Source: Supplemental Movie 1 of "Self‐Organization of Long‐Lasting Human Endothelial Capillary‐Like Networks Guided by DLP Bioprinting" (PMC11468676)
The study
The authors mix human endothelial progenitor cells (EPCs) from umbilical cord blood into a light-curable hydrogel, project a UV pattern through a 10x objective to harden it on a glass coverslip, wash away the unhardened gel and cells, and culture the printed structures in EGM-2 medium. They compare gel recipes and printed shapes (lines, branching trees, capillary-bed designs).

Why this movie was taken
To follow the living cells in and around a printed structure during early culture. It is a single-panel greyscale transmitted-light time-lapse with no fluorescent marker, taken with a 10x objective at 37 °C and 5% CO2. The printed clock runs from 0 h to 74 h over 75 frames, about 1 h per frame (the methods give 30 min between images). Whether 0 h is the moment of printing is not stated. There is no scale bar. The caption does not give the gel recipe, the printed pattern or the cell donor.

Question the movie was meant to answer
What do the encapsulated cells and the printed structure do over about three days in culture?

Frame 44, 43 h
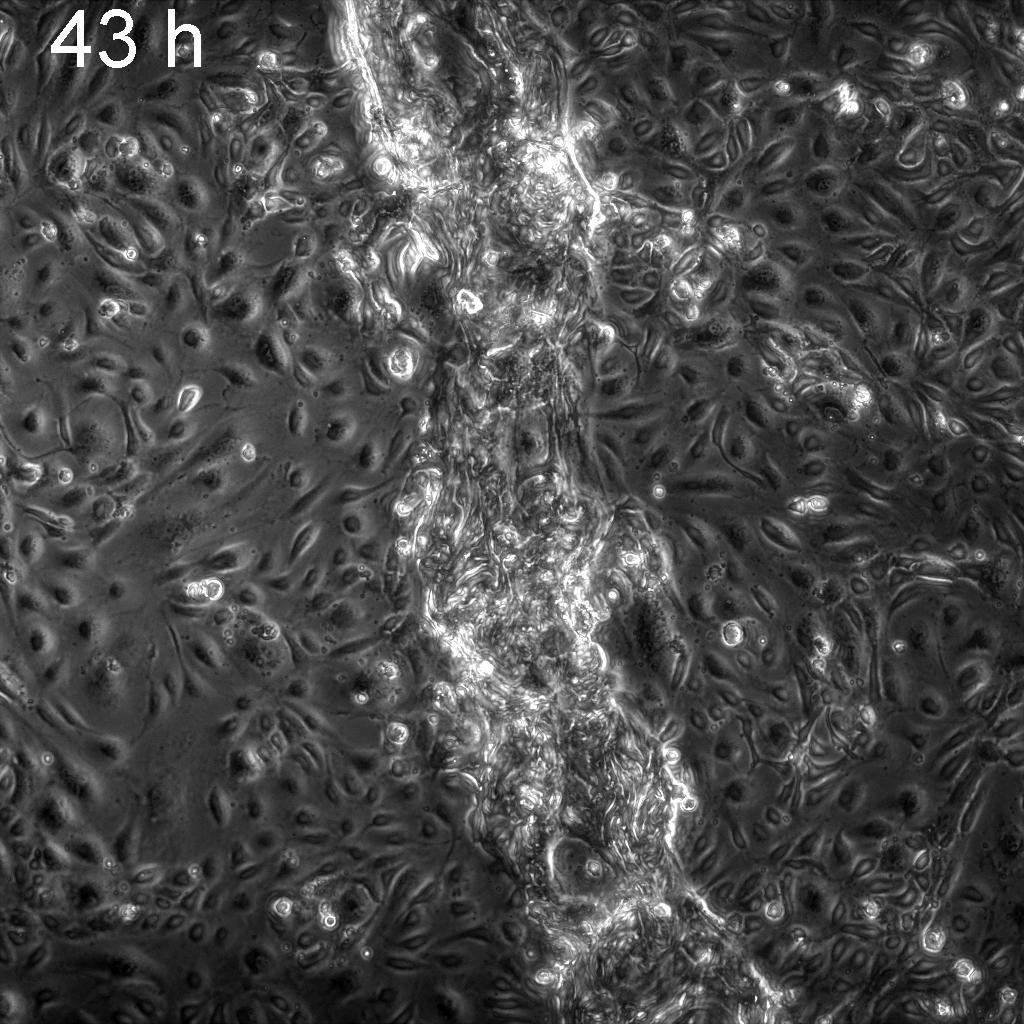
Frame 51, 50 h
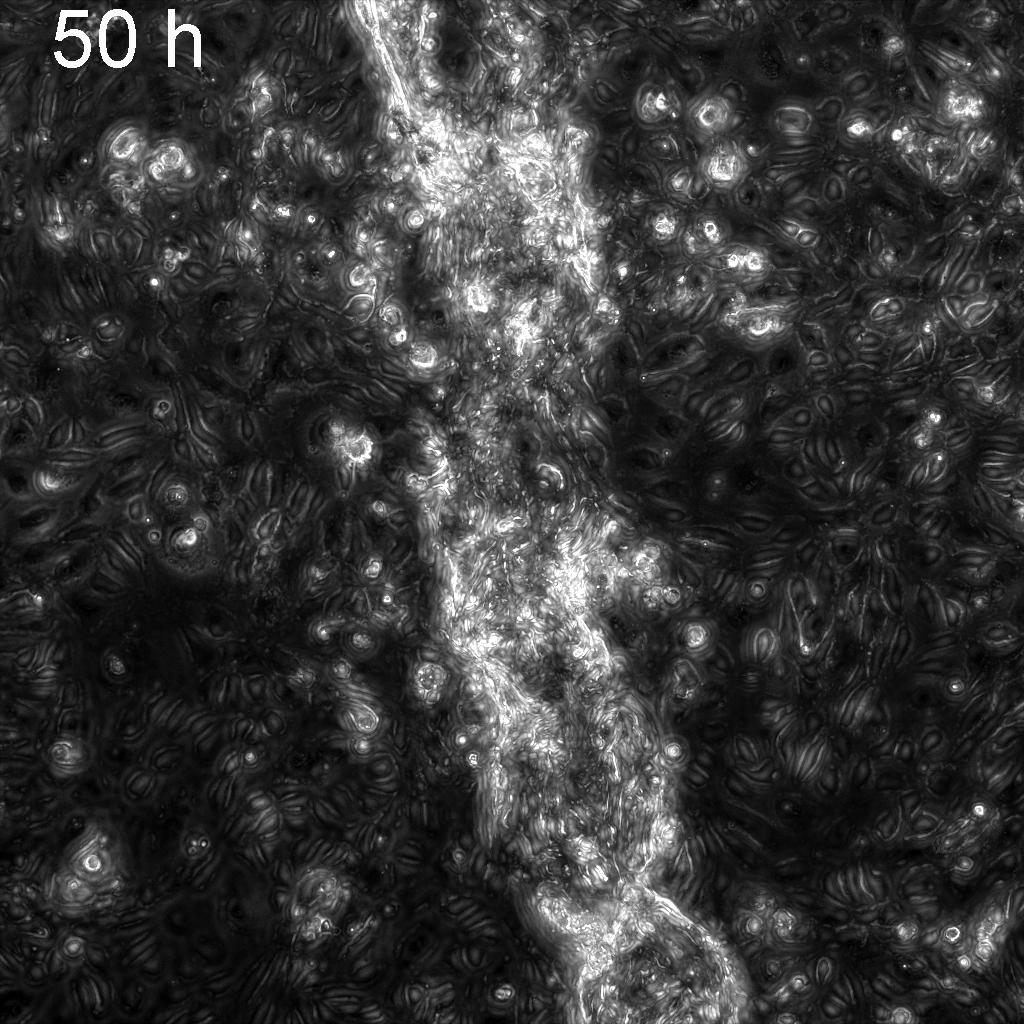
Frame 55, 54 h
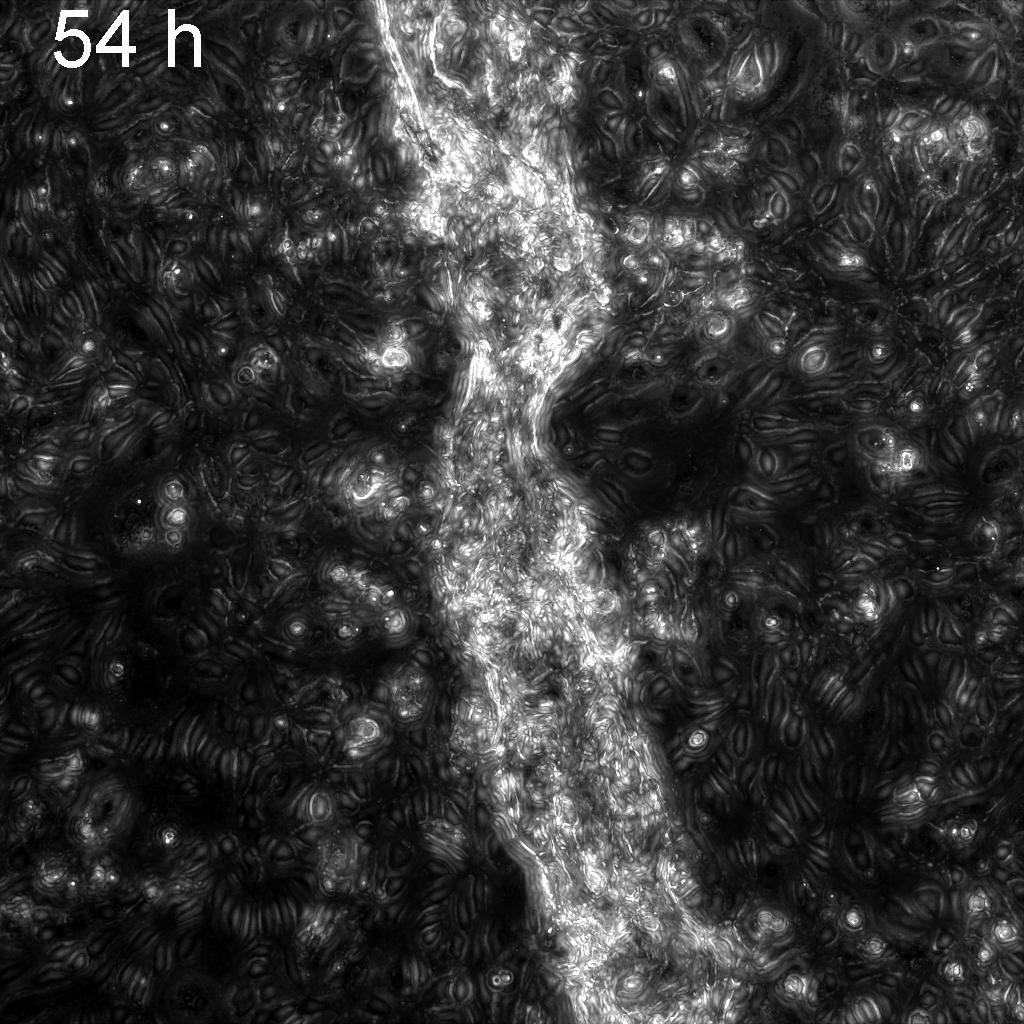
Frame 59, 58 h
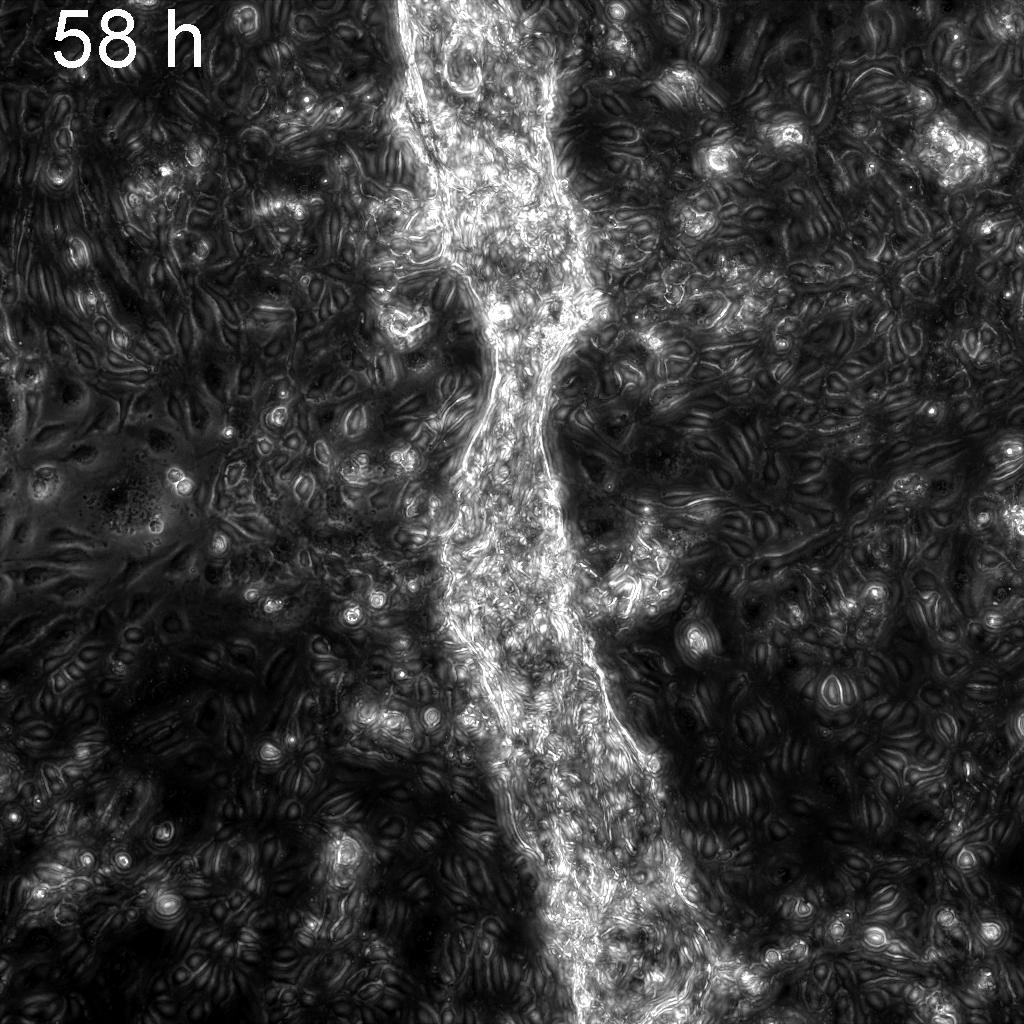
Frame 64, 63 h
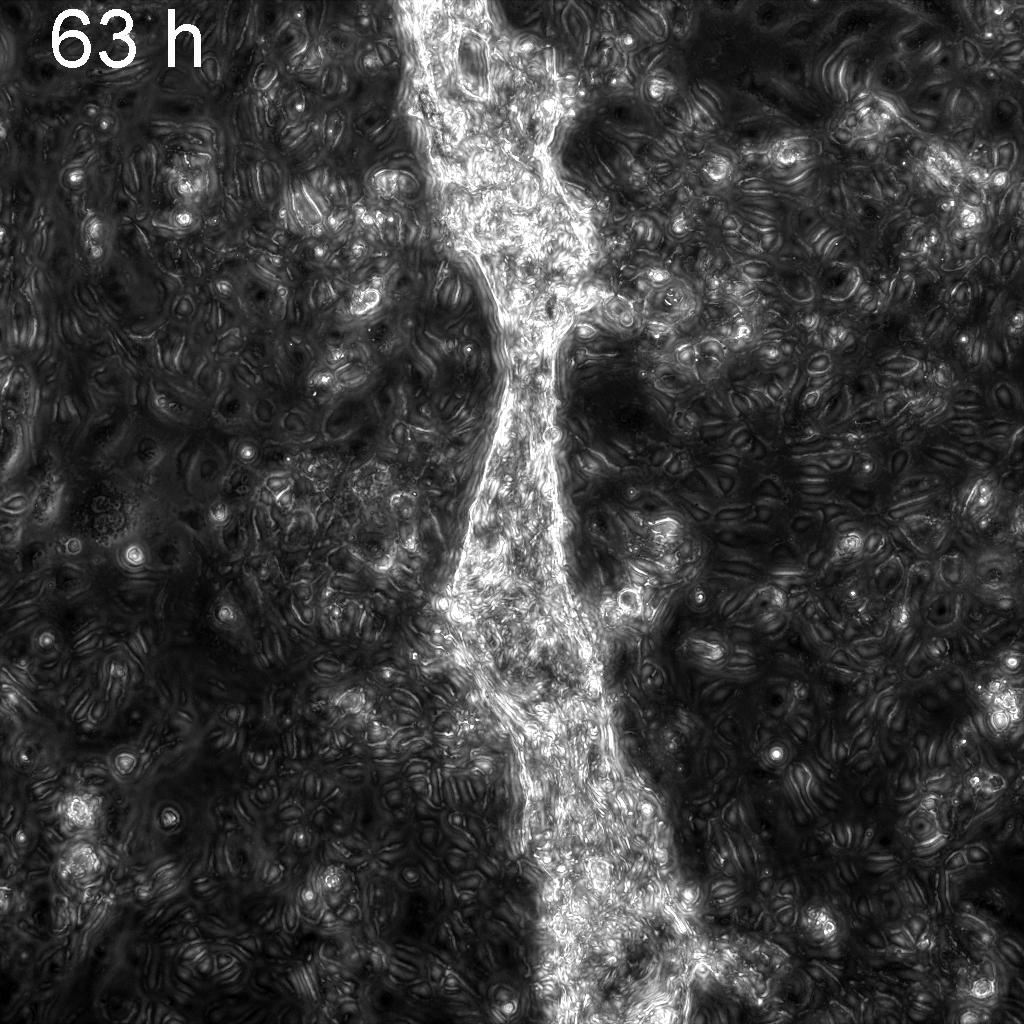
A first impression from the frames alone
Ground vacated by the retracting strip already carries flat cells, so a monolayer may lie under it. Seen: as the neck narrows between 50 and 58 h, no wide bare margin appears. When focus improves at 58-61 h, broad, evenly spaced flat cells reach right up to the neck edge. The pale mid-strip patch at 27-31 h and the opening at 48 h also show a smooth, sheet-like background. Inference: the strip may be a thicker layer peeling off a basal endothelial sheet, or it may leave its bottom cells behind. Either differs from a gel strip bonded directly to glass, and could explain its easy slip. Rapid infilling from the sides is the alternative.

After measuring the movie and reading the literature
Flat cells soon cover ground beside shrinking strip
As a printed strip of blood-vessel cells narrows, no wide bare margin lasts beside it, but newly uncovered ground often shows no cell nuclei at first, so the movie cannot show that a cell layer already lay underneath.

Where the cells beside the neck come from is not shown by this movie. The tests that could show it, z-sections or labelled cells, cannot be run, and my substitutes failed: directed flow was no stronger than in frame pairs 25 h apart, and nuclei could not be linked by eye at hourly intervals.

What is seen: the strip's right flank retreats about 44 px between frames 50 and 59, about 5 px/h with steps up to about 22 px. No wide margin opens, and in the better-focused frames 56 and 62 flat cells touch the edge. One window region in the strip is smooth at frames 26-30 and 48, and shows a flat nucleated cell at frame 44 and cell outlines at 49-51. Whether that cell lies under, in or on the gel is untested. Imaging changes at frame 50, so a thin lamella and bare glass look alike through much of the interval.

The stronger claim, that vacated ground already carries evenly spaced cells, did not hold when counted. I let a script pick the largest vacated patches in each movie. In the tree movie 5 of 12 were true edge retreats: 2 held cells at first exposure, 3 showed no clear nucleus, and one of those gained one two hours later. In the line movie 4 were edge retreats, none with a clear nucleus, but halo makes them nearly unreadable. The count was by eye, by one reader. Two hand-picked patches, at the neck and in the tree, also start smoother than nearby sheet and then fill. Pooling all edges gave no such lag, in a measure spoiled by halo.

The surrounding sheet shows apparent motion of 6.5-9.2 px/h, at least the mean retreat. Ordinary spreading and crawling could therefore keep the ground covered, and I favour it at about 65% as inference. A basal layer as main source is left at about 25%, and the nucleus-free patches make a dense, continuous one less likely.

The source paper has part of this in print: its day-7 confocal shows a 10 um tube above a 2D endothelial layer on the glass, in another recipe and without saying when those cells arrived. Fig 6 does not show what stays on the glass. The movies start 24 h after printing, and day-0 pictures show loose cells around the pattern, a plausible source of the sheet. A biliary system has a comparable tube over a monolayer. What remains new is a detail of timing.

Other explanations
(a) A basal endothelial layer, partial or continuous, uncovered by the strip: about 25% as main source, lowered after the count. For: one window region with a flat nucleated cell at f44 and outlines at f49-51; 2 of 5 patches with cells at exposure; Fig 4A, a day-7 10 um tube over a 2D layer. Against: 3 of 5 patches without a clear nucleus speak against a dense, continuous layer; the window cell may lie in or on the gel; Fig 4A is another recipe and width and shows only the end state. (b) The strip leaves its own bottom cells behind: about 7%; not separable from (a) without z-sections. (c) Bare glass or gel residue hidden by halo and defocus as the full account: about 3%; flat cells touch the edge in frames 56 and 62, though it could hold for single patches.

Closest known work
Nearest: PMC11468676 (source, opened): same system, a 2D endothelial layer on the glass under a raised tube at day 7. Left as new: only the timing, that vacated ground beside a narrowing strip has no wide lasting bare margin at 1 h sampling; origin is open in both. PMC8389215 (passages): biliary trees on micropatterns pre-seeded with endothelial cells, a hollow tube over a connected monolayer ('layer 1'); same two-layer geometry, but epithelial and built upward. PMC13331603 (passages): lymphatic endothelial tubes in a four-component gel in an alginate shell; no glass-attached sheet. PMC8475594 (passages): confluent endothelial monolayers migrate, measured by PIV; no retracting structure; no speed value taken. Searches gave nothing closer in titles and openings.

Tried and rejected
1) Optical flow beside retreating edges: null pairs 25 h apart gave the same inward bias. 2) Texture of vacated bands by age, all edges: no lag, halo-dominated. 3) Following single nuclei by eye at a retreating tip: cells could not be linked at 1 h. 4) Automatic strip edge before about frame 52: mask fragmented, not used. 5) Automatic vacated patches: 7 of 12 in the tree and 8 of 12 in the line movie were not outer-edge retreats and were left out by eye.

